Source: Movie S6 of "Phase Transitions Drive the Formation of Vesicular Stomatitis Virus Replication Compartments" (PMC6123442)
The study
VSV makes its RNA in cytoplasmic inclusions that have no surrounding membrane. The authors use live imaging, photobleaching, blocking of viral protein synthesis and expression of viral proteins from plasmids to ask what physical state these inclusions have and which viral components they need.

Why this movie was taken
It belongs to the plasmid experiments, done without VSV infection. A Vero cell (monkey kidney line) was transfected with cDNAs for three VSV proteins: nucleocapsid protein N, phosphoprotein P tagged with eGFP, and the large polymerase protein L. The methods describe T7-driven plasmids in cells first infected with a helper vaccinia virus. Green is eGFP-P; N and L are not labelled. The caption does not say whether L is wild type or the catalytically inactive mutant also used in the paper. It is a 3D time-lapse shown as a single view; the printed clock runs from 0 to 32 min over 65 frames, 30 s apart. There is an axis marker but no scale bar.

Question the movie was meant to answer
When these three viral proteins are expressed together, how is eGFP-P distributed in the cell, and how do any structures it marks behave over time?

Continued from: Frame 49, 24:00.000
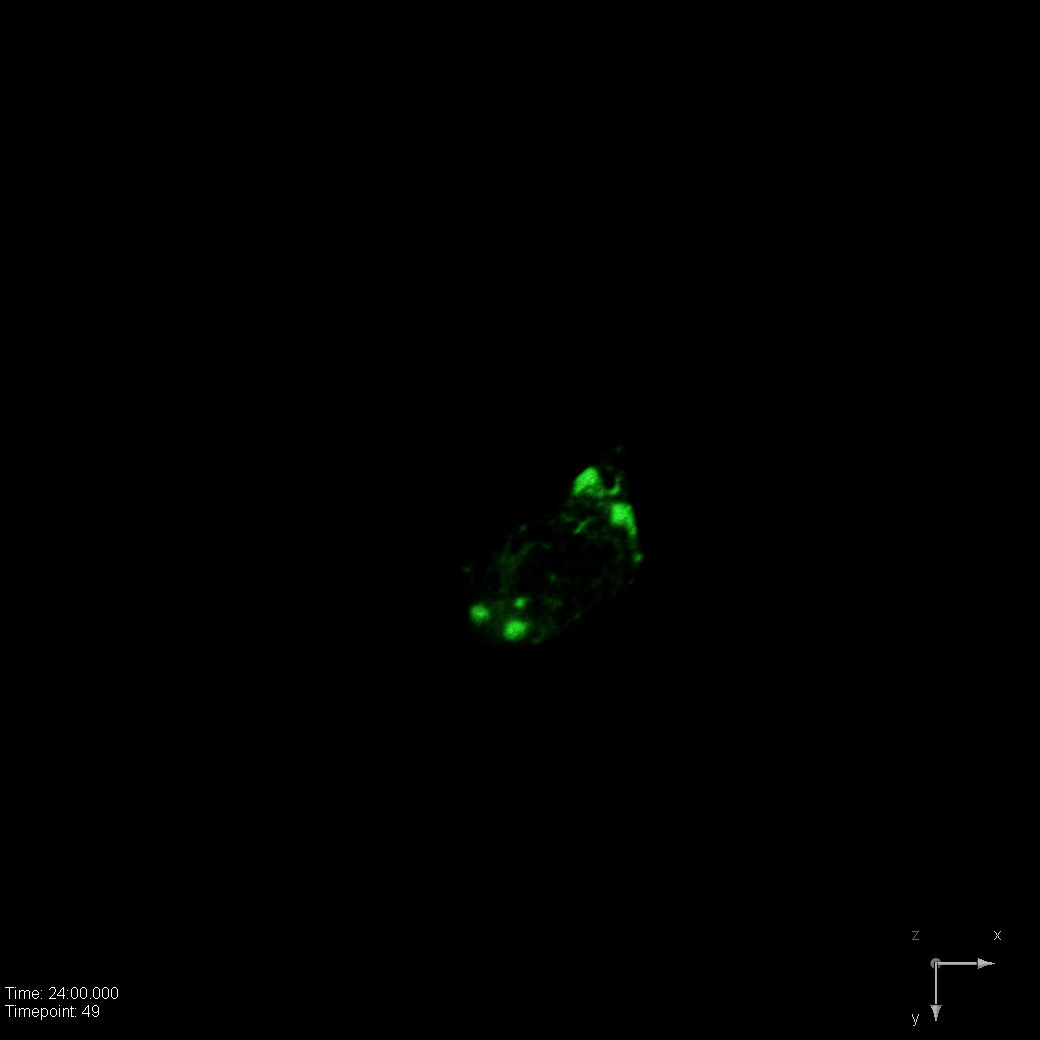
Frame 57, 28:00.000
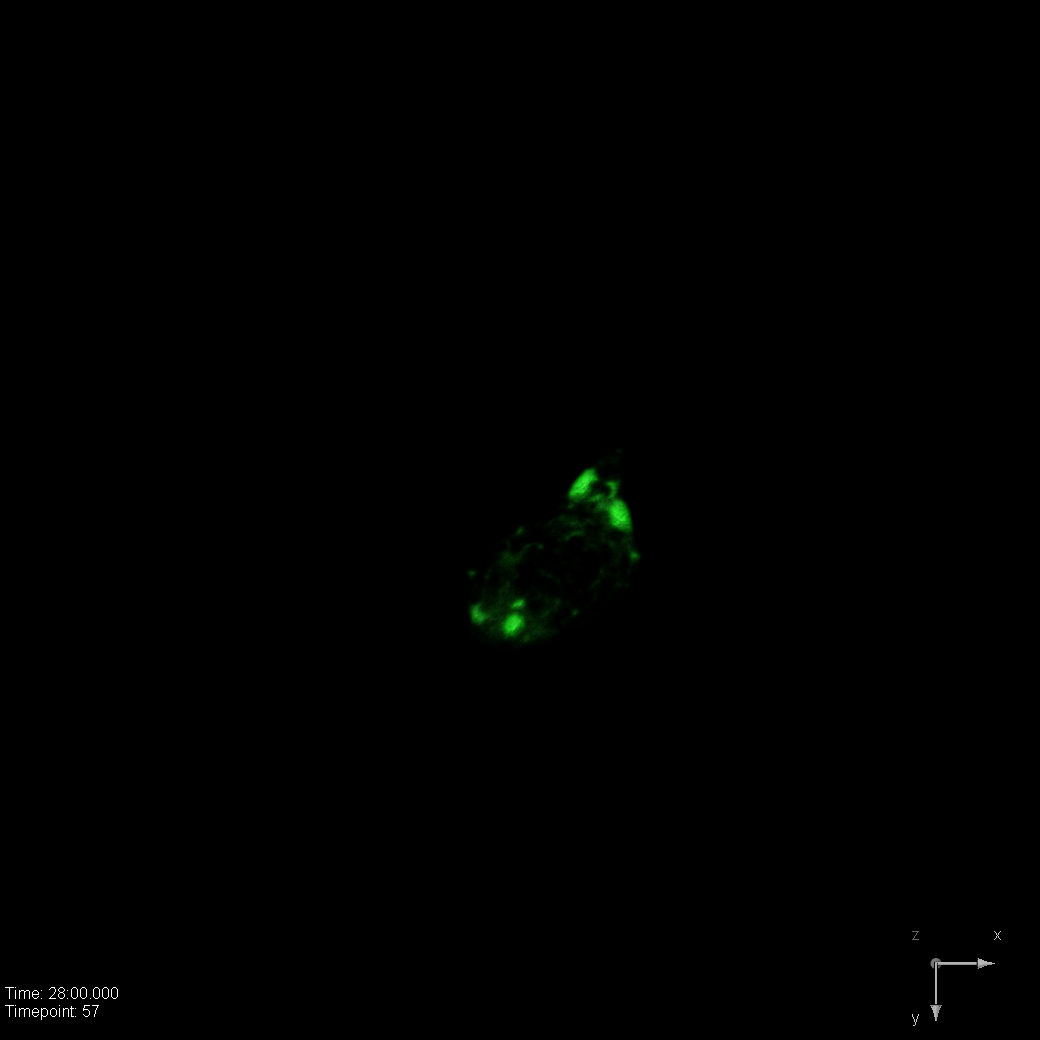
The cell stays quiet, with P-rich bodies changing outline between frames at only about half the early rate, yet slow reshaping continues and their roundness proves a passing state rather than an endpoint. The outermost body stays nearly round until about 26:00 while it dims, then becomes notched, a crescent by 28:00, as if a vesicle were pressing into it, although tilt or movement in depth could look similar. Its neighbour keeps most of its brightness, so bleaching alone does not explain the loss. The larger body lengthens into an oval, and the inner spot stretches into a short bar beside it without joining.

The edge patch does the reverse. Its tail shortens and largely disappears by 28:00, leaving a compact, tapered body still moulded to the cell edge, while a small P-rich spot farther along stays separate. The tail was probably drawn in by cohesion, so it was not firmly anchored. In the extension, the wedge lengthens into an oval along the opposite edge and the strand still curls around the dark gap. Opposite changes at the same time point to local forces acting on soft material.

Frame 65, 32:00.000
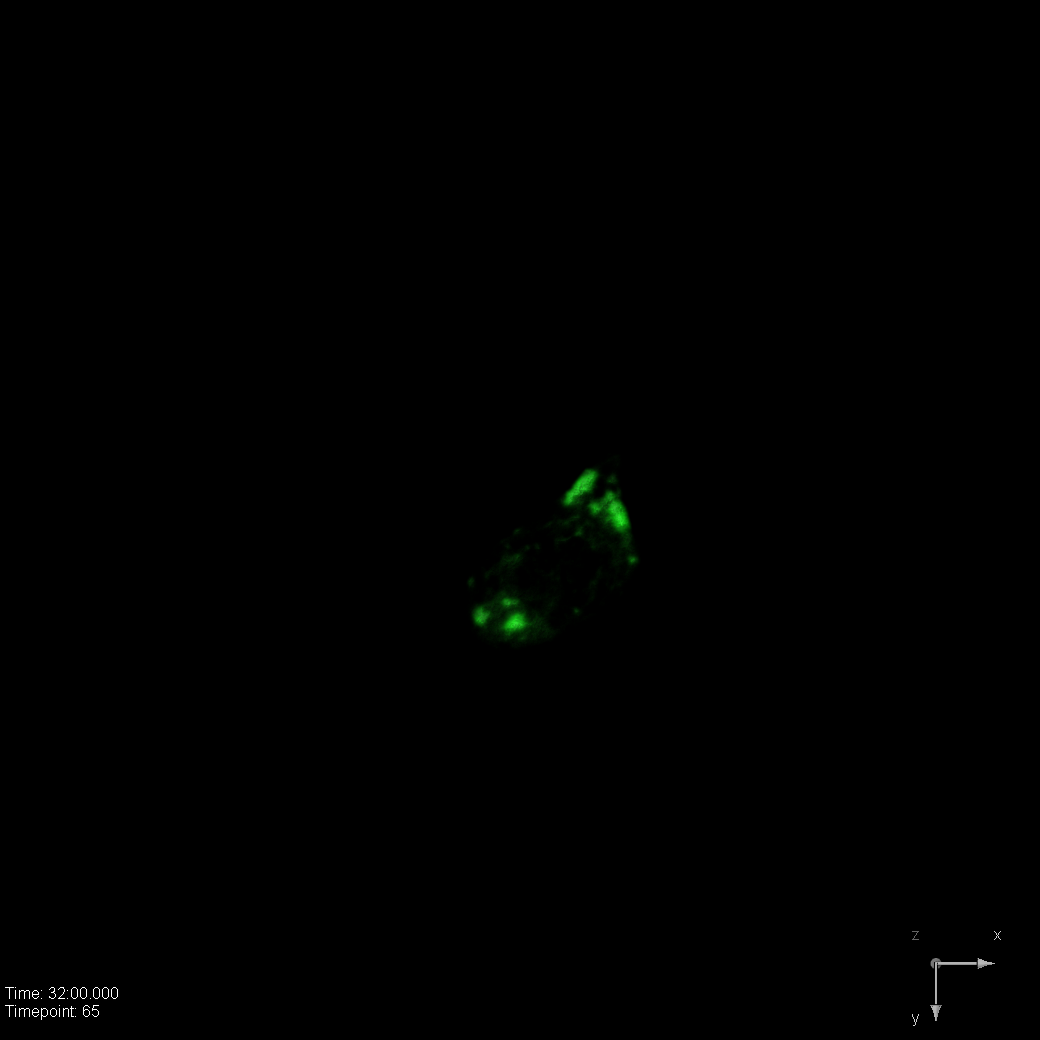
The P-rich bodies are still slowly changing shape when the movie ends, with no sign of settling into spheres or merging. At the blunt end, the outermost body recovers from its crescent to a compact form by about 30:00, so that indentation was reversible, but it stays dim and becomes slightly uneven again. The larger body broadens and turns angular, and the inner bar shortens to a faint spot, still separate beside it.

In the extension, the curled strand breaks up its loop and eGFP-P gathers as lumps against the inner side of the edge patch from about 30:00, probably because the vesicle it surrounded moved. The lumps touch the patch but are not smoothly absorbed. The opposite oval is drawn into a rod along its edge. The mesh over the cell body is now about a tenth as bright as at the start, and the dense material in the extension is dimming too, so bleaching or loss of P now affects both.

Over 32 minutes, then, P expressed with N and L forms cohesive, deformable bodies without VSV infection. Their joining, splitting and shape recovery fit a viscous liquid or soft gel, but lasting fusion was never clear. This movie alone cannot show which protein is required; other work reports that L is needed in addition to N and P [PMC8230417].

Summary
VSV P bridges the polymerase L and the nucleocapsid protein N, and these multivalent contacts are thought to condense the proteins into membraneless inclusions. In this cell, expressing all three without VSV infection, eGFP-P is already in angular dense patches and a fainter mesh at 00:00. The dense bodies stay cohesive while changing shape within minutes. The dumbbell compacts by 02:00. Two blunt-end bodies are bridged from 11:30, form a neck and part by 14:00, and both large bodies there are nearly round around 22:00 before deforming again. In the extension, P withdraws from the tip, condenses into an oval at 20:00, becomes a wedge beside a looping strand at 24:00 and a rod by 32:00, while the tail of the edge patch is drawn in by 28:00. Cohesion probably competes with organelles, the cell edge and microtubule-based forces; VSV inclusions in infected cells round up when microtubules are removed [PMC8230417]. The mesh fades from the start, the dense bodies mainly after 20:00, and reshaping slows to about half its early rate from about 22:00. The bodies never settle into stable spheres.

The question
The movie answers partly. The distribution is clear: eGFP-P concentrates in a few dense bodies at the cell's blunt end and around the base of the extension, plus a mesh that is prominent at 00:00 and sparse by 32:00. P made alone spreads through the cell [PMC2891829], which suggests that N and L help gather it here. The behaviour is also clear at the level of shape: bodies deform and recover (00:00–02:00, 07:00–08:00, 28:00–30:00), join and split (11:30–14:00) and round transiently (22:00). Their physical state is less certain. Recovery argues against a rigid aggregate. Splitting after a brief join does not exclude a liquid, since inclusions in infected cells also fuse and split, but without lasting fusion or photobleaching, viscous liquid and soft gel both remain possible. One cell, without omission controls or visible N and L, cannot show which proteins are needed; other work reports that L is required besides N and P [PMC8230417].

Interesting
The mesh over the cell body halves in the first 8 minutes while the dense bodies keep their brightness. Uniform bleaching should dim both, so mesh P may be recruited, lost or moved in depth; the dense bodies do not visibly grow, so recruitment could at most offset their own losses. Confidence is high for the fading, low for transfer. Measuring total volume-integrated eGFP-P, with photoactivation of mesh P, would separate these.

Reshaping slows across the cell in the last 10 minutes. Falling motor activity, light damage or stiffening of the material could do this. Confidence is high for the slowing, low for the cause. Repeating at lower light dose, with photobleaching recovery measured early and late, would distinguish them.

P-rich material curls around a round dark space in the extension (05:00, and again about 24:00–28:00). It may wet a vesicle or vacuole, or simply be pushed aside by it. Confidence is moderate that something excludes P, low for wetting. Membrane and vaccinia-factory DNA labels, imaged with P in 3D, would identify it.

Blunt-end bodies stay close for 32 minutes without lasting fusion. High viscosity, gelation or cytoskeletal forces could keep them apart. Confidence is moderate, because contacts in depth are uncertain. Photobleaching half a body would test mixing, and depolymerizing microtubules or actin would test the forces; comparing wild-type and inactive L would test whether polymerase activity matters.

